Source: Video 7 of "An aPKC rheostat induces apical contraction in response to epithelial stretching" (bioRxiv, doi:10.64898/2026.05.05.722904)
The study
The authors use the follicle cells of Drosophila egg chambers, an epithelium surrounding the germline cyst, to ask how the apical kinase aPKC and the proteins it phosphorylates, including the polarity protein Yurt, relate to cell shape and mechanics.

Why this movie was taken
To test mechanical stretching separately from normal development, early egg chambers (none beyond stage 9; exact stage not stated for this movie) were cultured outside the fly and gently flattened under a coverslip. Greyscale shows GFP-Yurt, with GFP inserted at the endogenous yurt gene. The follicle cells form the outer layer, with their apical side facing the germline inside. Single panel, labelled "GFP-Yurt under compression"; no drug or mutant is mentioned. One frame every 5 min, no printed clock; when compression began relative to the first frame is not stated. Scale bar 10 µm. Video 8 is a second example of the same experiment.

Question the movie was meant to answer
Does the distribution of GFP-Yurt in the follicle cells change while the egg chamber is compressed, and if so, where and when?

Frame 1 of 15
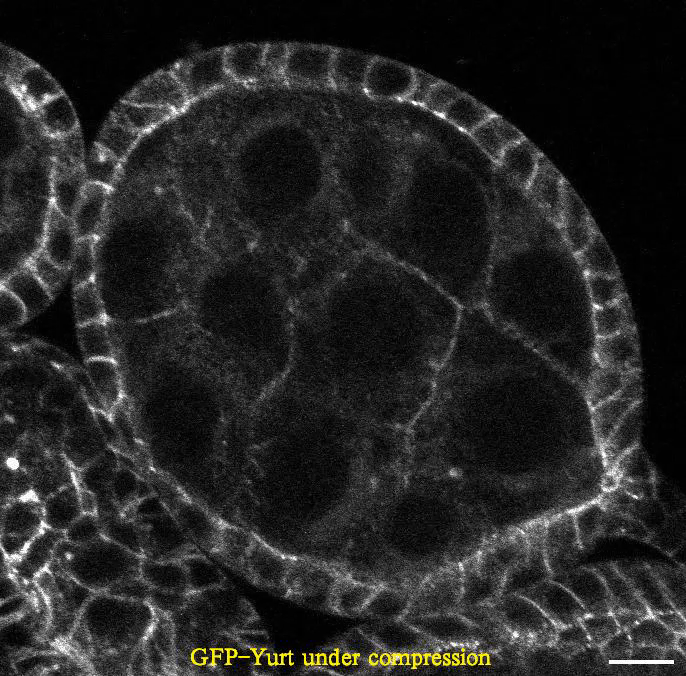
The follicle cells form a one-cell-thick epithelium around a germline cyst, whose large nurse cells show as dark nuclei separated by faintly labelled membranes. Each follicle cell faces the germline with its apical surface and rests basally on the basement membrane that encases the egg chamber. As the cyst grows or is flattened, this layer must accommodate the change in surface while keeping its polarity. Yurt is a FERM-domain protein. In other work, aPKC phosphorylation keeps it off the apical membrane; when that is relieved, Yurt binds Crumbs apically and raises myosin-dependent tension (PMC8282337). Where Yurt sits therefore reports on both polarity and contractility, and flattening tests whether load alone can shift it.

At this first time point, GFP-Yurt outlines the lateral contacts between mostly cuboidal cells and is weak basally. It is brightest as spots where many lateral contacts reach the apical side, the level of the adherens junctions, at about 1.6 times the lateral signal. Between these spots the apical line is patchy and on average no brighter than the lateral contacts. Part of it may belong to the abutting germline membrane, since nurse cells carry Yurt too. Because compression may already have begun, this is a starting reference rather than an unstressed baseline. The epithelium is continuous.

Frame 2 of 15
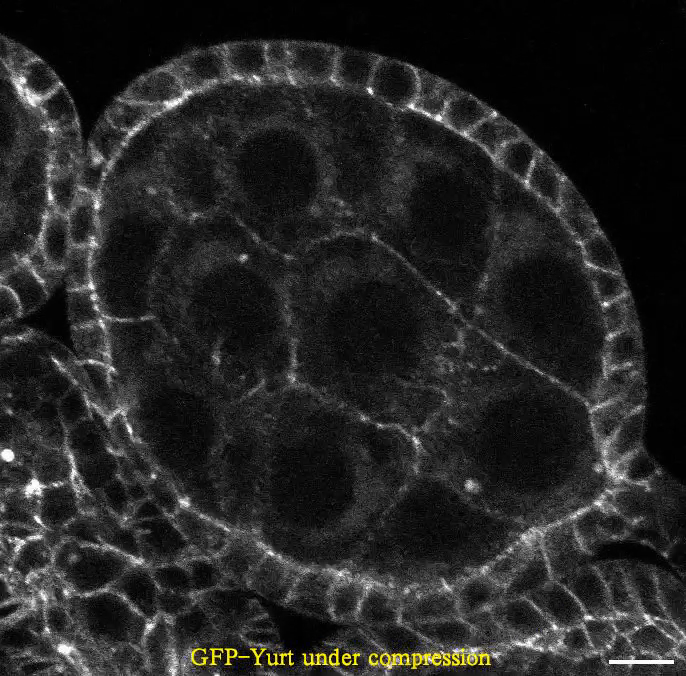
The follicle cells may be starting to gather GFP-Yurt at their apical corners. Along the outer arc, spots brighten where lateral contacts meet the apical side, by roughly a tenth on average, while the apical membrane between them hardly changes. The line there looks somewhat more continuous, but the outer flank shows no gain yet, and Yurt remains on the lateral contacts with the basal side weak. A start at the corners would fit the adherens-junction region capturing Yurt before the rest of the apical surface can hold it, perhaps because aPKC keeps excluding it there. Five minutes is more compatible with redistribution of existing protein than with new synthesis.

The cyst's section grows by about 4% in area, as expected if flattening spreads it. The follicle layer keeps its height over the arc and is thinner only along the outer flank, where a large nurse cell bulges against it. Nurse-cell boundaries and nuclei have also changed outline, so the cyst has deformed or a different optical plane is being sampled. The change is small enough that one interval cannot separate real recruitment from a cleaner cross-section, and the abutting germline membrane may still contribute.

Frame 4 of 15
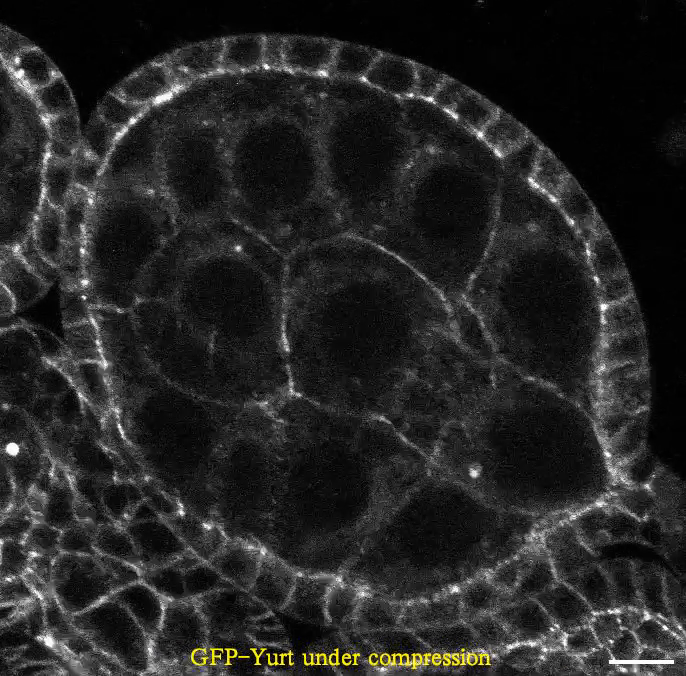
The follicle cells are concentrating Yurt at the apical ends of their lateral contacts. Over these ten minutes the junctional GFP-Yurt spots become about a quarter brighter and now stand well above the membrane on either side, giving the germline-facing line a beaded look around the arc and much of the outer flank. The apical membrane between spots gains less and varies strongly from cell to cell. This order fits a junctional capture site that fills before the free apical surface, although neither binding nor aPKC activity is visible here. Lateral contacts keep nearly the same brightness, so the added Yurt need not have come from them; a cytoplasmic pool could supply it.

Nurse-cell membranes deeper in the cyst sharpen too, by about a tenth, so better focus could explain part of the gain. They do not acquire matching spots at the follicle-cell corners, which favours a real follicle-cell response.

The response is uneven: a gap remains on the outer flank where a nurse-cell boundary meets the layer, and where the epithelium is wedged against adjacent tissue the line is more broken, possibly because cells there are cut obliquely. The cyst's section expands by another 5%, and the arc epithelium is perhaps slightly lower, close to the limit of what can be resolved.

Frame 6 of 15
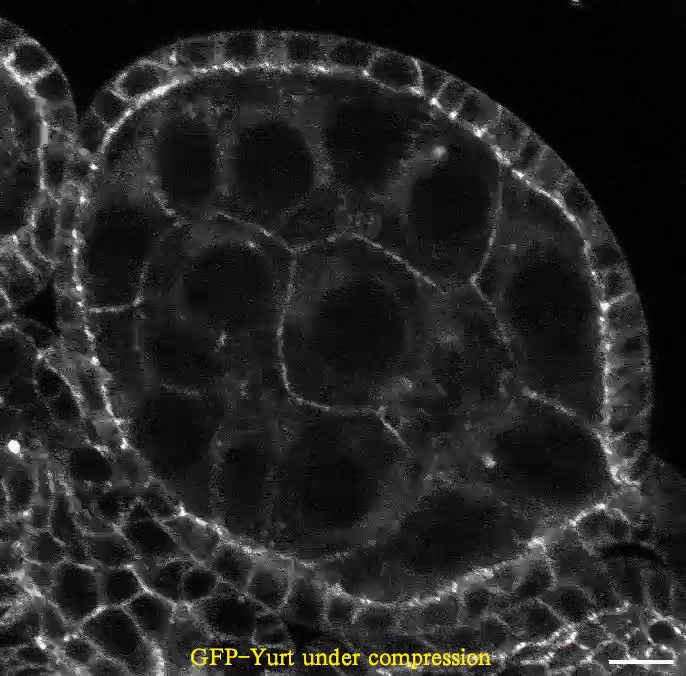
The follicle cells are holding the Yurt gathered at their apical corners and beginning to fill gaps between them. Junctional spots stay about as bright as at the end of the last interval. The gap on the outer flank fills over these ten minutes, first with spots and then with a nearly continuous GFP-Yurt line. Many cells still have a dimmer apical membrane between bright corners; the large rounded cell in the outer arc shows this well, with a bright spot at each apical corner and a faint surface between them. The line is more even in parts of the side facing the neighbouring tissue, while the side against the next chamber stays beaded. Cells therefore differ in how far they have gone, probably reflecting local load, aPKC activity or the cut, none of which can be separated here.

Lateral contacts are now slightly fainter on average, by about a tenth, the first hint that some apical Yurt comes from the lateral membrane, though heavier image compression may hide weak contacts. Nurse-cell membranes dim again while the junctional spots remain, so the spots are not explained by focus alone.

The cyst's section grows by a further 3%, slower than before, and the epithelium stays intact at roughly the same height.

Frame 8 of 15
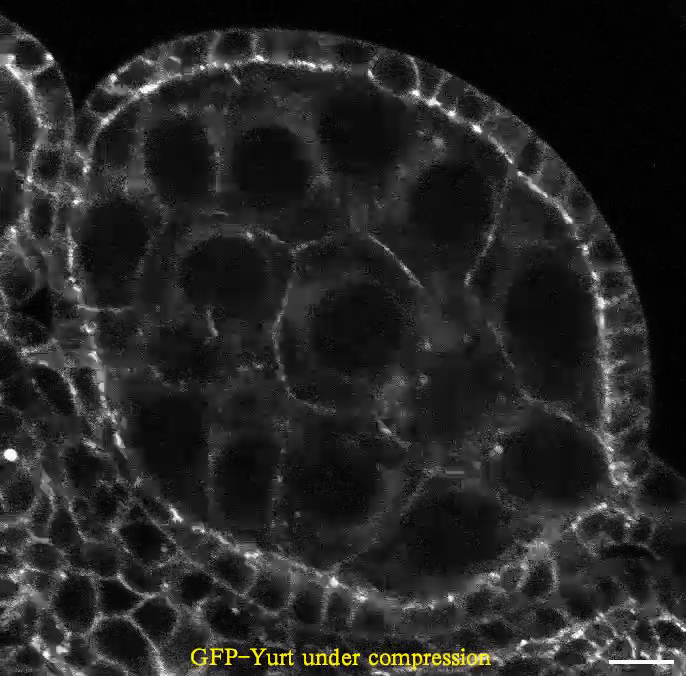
The follicle cells are mostly maintaining their apical Yurt rather than adding more. Over these ten minutes the GFP-Yurt spots at the apical corners keep their brightness, the membrane between them gains little if anything, and the outer-flank line stays strong, including the gap that filled earlier. The protein is thus stably held at the junctions while much of the free apical surface remains only partly occupied. Nurse-cell membranes are about as bright overall as before, so they give no sign of a focus change large enough to create or erase the line.

A short break beside the rounded cell in the outer arc, and patchiness on the side against neighbouring tissue, appear in this last frame, where image compression is heavy. The arc line was continuous there five minutes earlier, so these breaks are not good evidence that cells lost Yurt.

At the end of the arc next to the neighbouring chamber, one follicle cell has gathered bright Yurt on part of its lateral side, away from the germline. Accumulation there is not strictly apical; what distinguishes that cell is unknown.

Lateral contacts remain visible in many cells. The cyst's section expands only about 2% more, and the epithelium stays continuous with little change in height.

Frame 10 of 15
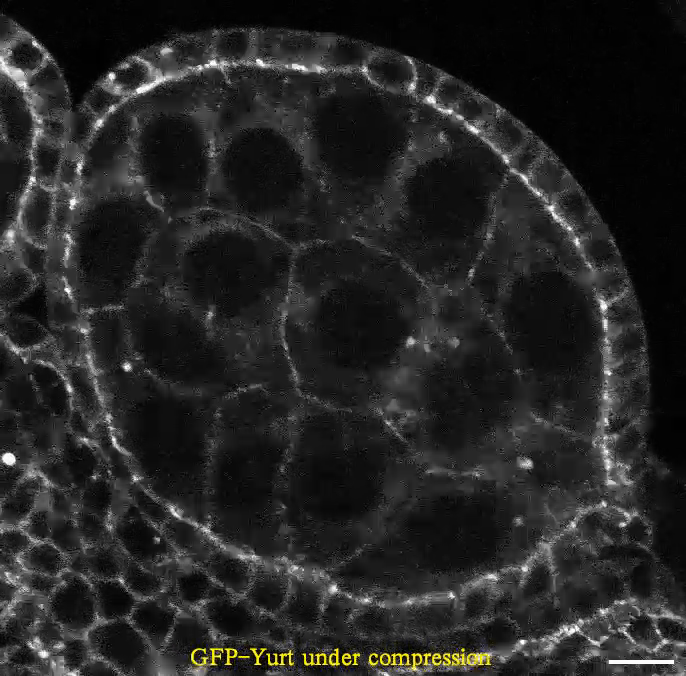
The follicle cells now spread Yurt across the apical membrane between their junctions. Over these ten minutes the free apical surface of cells in the arc and outer flank brightens by about a quarter on average, while the junctional spots, already strong, gain much less. The beads therefore merge toward a continuous GFP-Yurt line. Nurse-cell membranes do not brighten overall, which argues that the gain lies mainly in the follicle cells, although the abutting germline membrane cannot be resolved. This looks like a second step after junctional capture: probably aPKC exclusion has weakened enough for Yurt to be retained over the whole apex, but aPKC activity is not visible here.

The beaded line facing the neighbouring tissue also becomes smoother, and only the side pressed against the next egg chamber stays in separate stretches. That chamber's own germline-facing line looks more continuous too, so the pattern is not confined to one cyst.

Lateral contacts change little. The cyst's section has nearly stopped expanding, so the spreading of Yurt continues after most of the visible deformation, as a delayed response would. One nurse-cell nucleus near the outer flank drops out of view as new membrane appears, so the plane or cyst has shifted locally. Epithelial height is essentially unchanged.

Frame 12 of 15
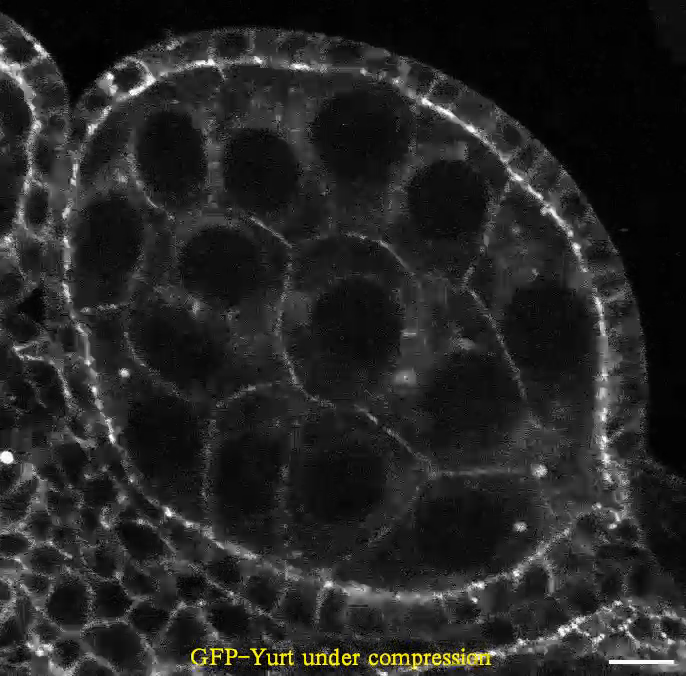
The follicle cells are largely sustaining their apical Yurt, with one further local gain. On the side pressed against the next egg chamber, the separate stretches have joined into a nearly continuous GFP-Yurt line. The outer arc and outer flank stay strong, so apical retention there has lasted, probably because recruitment and removal of Yurt are near balance.

Continuity is not permanent everywhere: the line is weak on the flank wedged against densely packed neighbouring cells, becomes spotty along part of the side facing the neighbouring tissue, and is thin where the rounded outer-arc cell has lost its clear outline. That cell had kept its rounded shape through every frame so far, until five minutes ago, without dividing. A shift in the plane could explain all three. Some nurse-cell membranes near the corner sharpen as others weaken, so this interval does not by itself show a gain specific to follicle cells.

At the chamber's corner near the adjacent tissue, the follicle layer's inward bulge becomes less pronounced, so the tissue is still rearranging locally although the cyst's section is no longer growing. Lateral contacts look faint on the outer flank but persist elsewhere, and epithelial height is little changed.

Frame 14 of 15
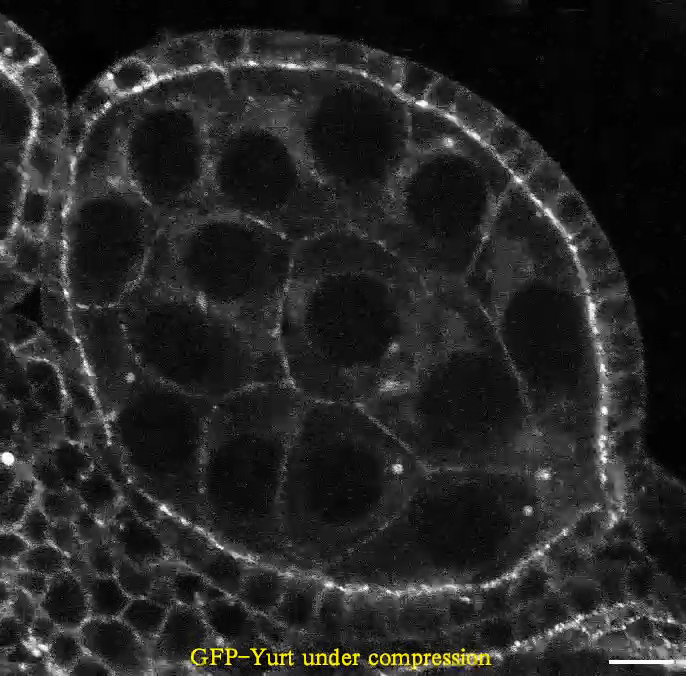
The follicle cells are in a maintenance phase: apical Yurt persists around most of the cyst with only small local gains. The thin stretch in the outer arc has filled, and the line facing the neighbouring tissue, hazy and spotty before, is now narrower and more continuous, perhaps partly because those cells are cut more squarely. A gap persists on the flank where the layer meets densely packed neighbouring cells, so enrichment is still not complete in this plane.

The nurse-cell membrane near the corner fades steadily while the adjacent apical line stays bright. That favours a substantial follicle-cell contribution, although focus is still shifting.

Several lateral contacts are clear in the outer arc yet faint on the outer flank, so apical Yurt coexists with a lateral pool. Retention probably balances removal by now, but without an uncompressed control the movie cannot assign this to load. The epithelium stays intact, with little change in height.

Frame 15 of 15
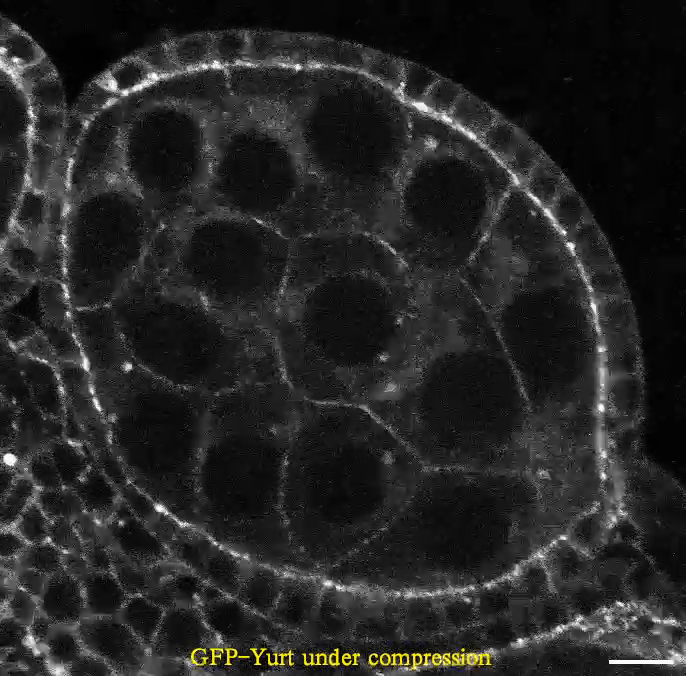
The follicle cells keep Yurt at their germline-facing side through this last five minutes, and the apical membrane between junctions in the outer arc may brighten a little more. The outer-flank line stays strong and almost unbroken. The gap beside the densely packed neighbouring cells is now bridged by a thin, weaker GFP-Yurt line, so those cells may be the last to enrich Yurt, or the plane now cuts them better. Some nurse-cell membranes sharpen while others fade, so focus or cyst shape is still changing.

A few lateral contacts still show on the outer flank and at the corner near the adjacent tissue. On average lateral contacts end about a fifth fainter than at the start, so partial transfer to the apical side is plausible, but a lateral pool remains.

Over about 70 minutes, Yurt concentrated first at the apical corners of the cells, mainly in the first 15–20 minutes as the cyst's section expanded, and then spread between them, most clearly from about 35 to 45 minutes. The epithelium remained intact. Junctional capture followed by apical retention under load, perhaps with weakening aPKC exclusion, fits this order, but neither tension nor aPKC activity is seen, and the abutting germline membrane may contribute.

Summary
The follicle epithelium encloses the germline, apical side inward. In other work, aPKC phosphorylation keeps Yurt off the apical membrane; when relieved, Yurt binds Crumbs there and promotes myosin-dependent tension (PMC8282337).

GFP-Yurt moves apically in two overlapping steps in the outer arc and flank. At 0 min, spots at the apical ends of lateral contacts, the level of the adherens junctions, were about 1.6 times as bright as those contacts, and the apical membrane between them was about equal to them. By 20 min the junctional spots reached about 2.7 times and then held. The free apical membrane rose to about 1.3 times by 10–25 min, then to about 1.6–1.9 times by 40–55 min and 2.1 times at 70 min, making the line nearly continuous. Regions against other tissue lagged or varied.

The cyst's section grew about 12% in area by 25 min, reached about 15% near 40–50 min, and then levelled; its width rose about 6%. Epithelial height changed too little to establish thinning. Lateral contacts ended about a fifth fainter. The layer stayed continuous.

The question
Yes: GFP-Yurt becomes enriched at the germline-facing side of the follicle cells, first at the junctions (frames 1–5, 0–20 min) and then across the apical membrane between them (most clearly frames 8–10, 35–45 min, continuing to frame 15). Neighbouring chambers also show the apical line. The second compression movie shows a similar beaded-to-linear apical pattern, and the close-up movie shows the junction-first order more cleanly.

The movie establishes the redistribution better than its cause. Cyst expansion accompanies the junctional step and precedes most of the spreading, as expected for a response to stretch, but compression's start is unknown and no uncompressed control is shown. Nurse-cell membranes sharpen for the first 15 min, so focus may add to the early gain; they stay level from 25 min while the apical line brightens. Comparison is safest within frames, because overall brightness looks evened out. The germline membrane is not resolved, and tension, aPKC activity and reversibility were not measured.

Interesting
1. The junction-first order suggests two apical binding steps. In this study's aPKC-inhibitor movie, Yurt also passes from junctional spots to a continuous line, so stretch may act by lowering aPKC activity. Confidence is moderate to high for the order and low for the cause. An aPKC activity reporter with Yurt during compression and release would test it.

2. Lateral Yurt falls as apical Yurt rises, so cells may partly move an existing pool. Spots brighten before lateral contacts clearly fade, which leaves room for a cytoplasmic source. Confidence is moderate to low, given focus and image compression. Photoconverting lateral Yurt would trace it, and tagging Yurt only in follicle cells would exclude the germline.

3. Two cells stand out. One rounded outer-arc cell can be followed from 0 to 50 min without dividing, with bright apical corners and a fainter apex; that makes an ordinary mitosis less likely, though arrest is possible. A cell beside the next chamber gathers a bright lateral patch of Yurt, clear from about 35 min. Confidence is good for both patterns and low for their meaning. Histone, junction and cell-death markers would test whether these cells are arrested, damaged or specialised.

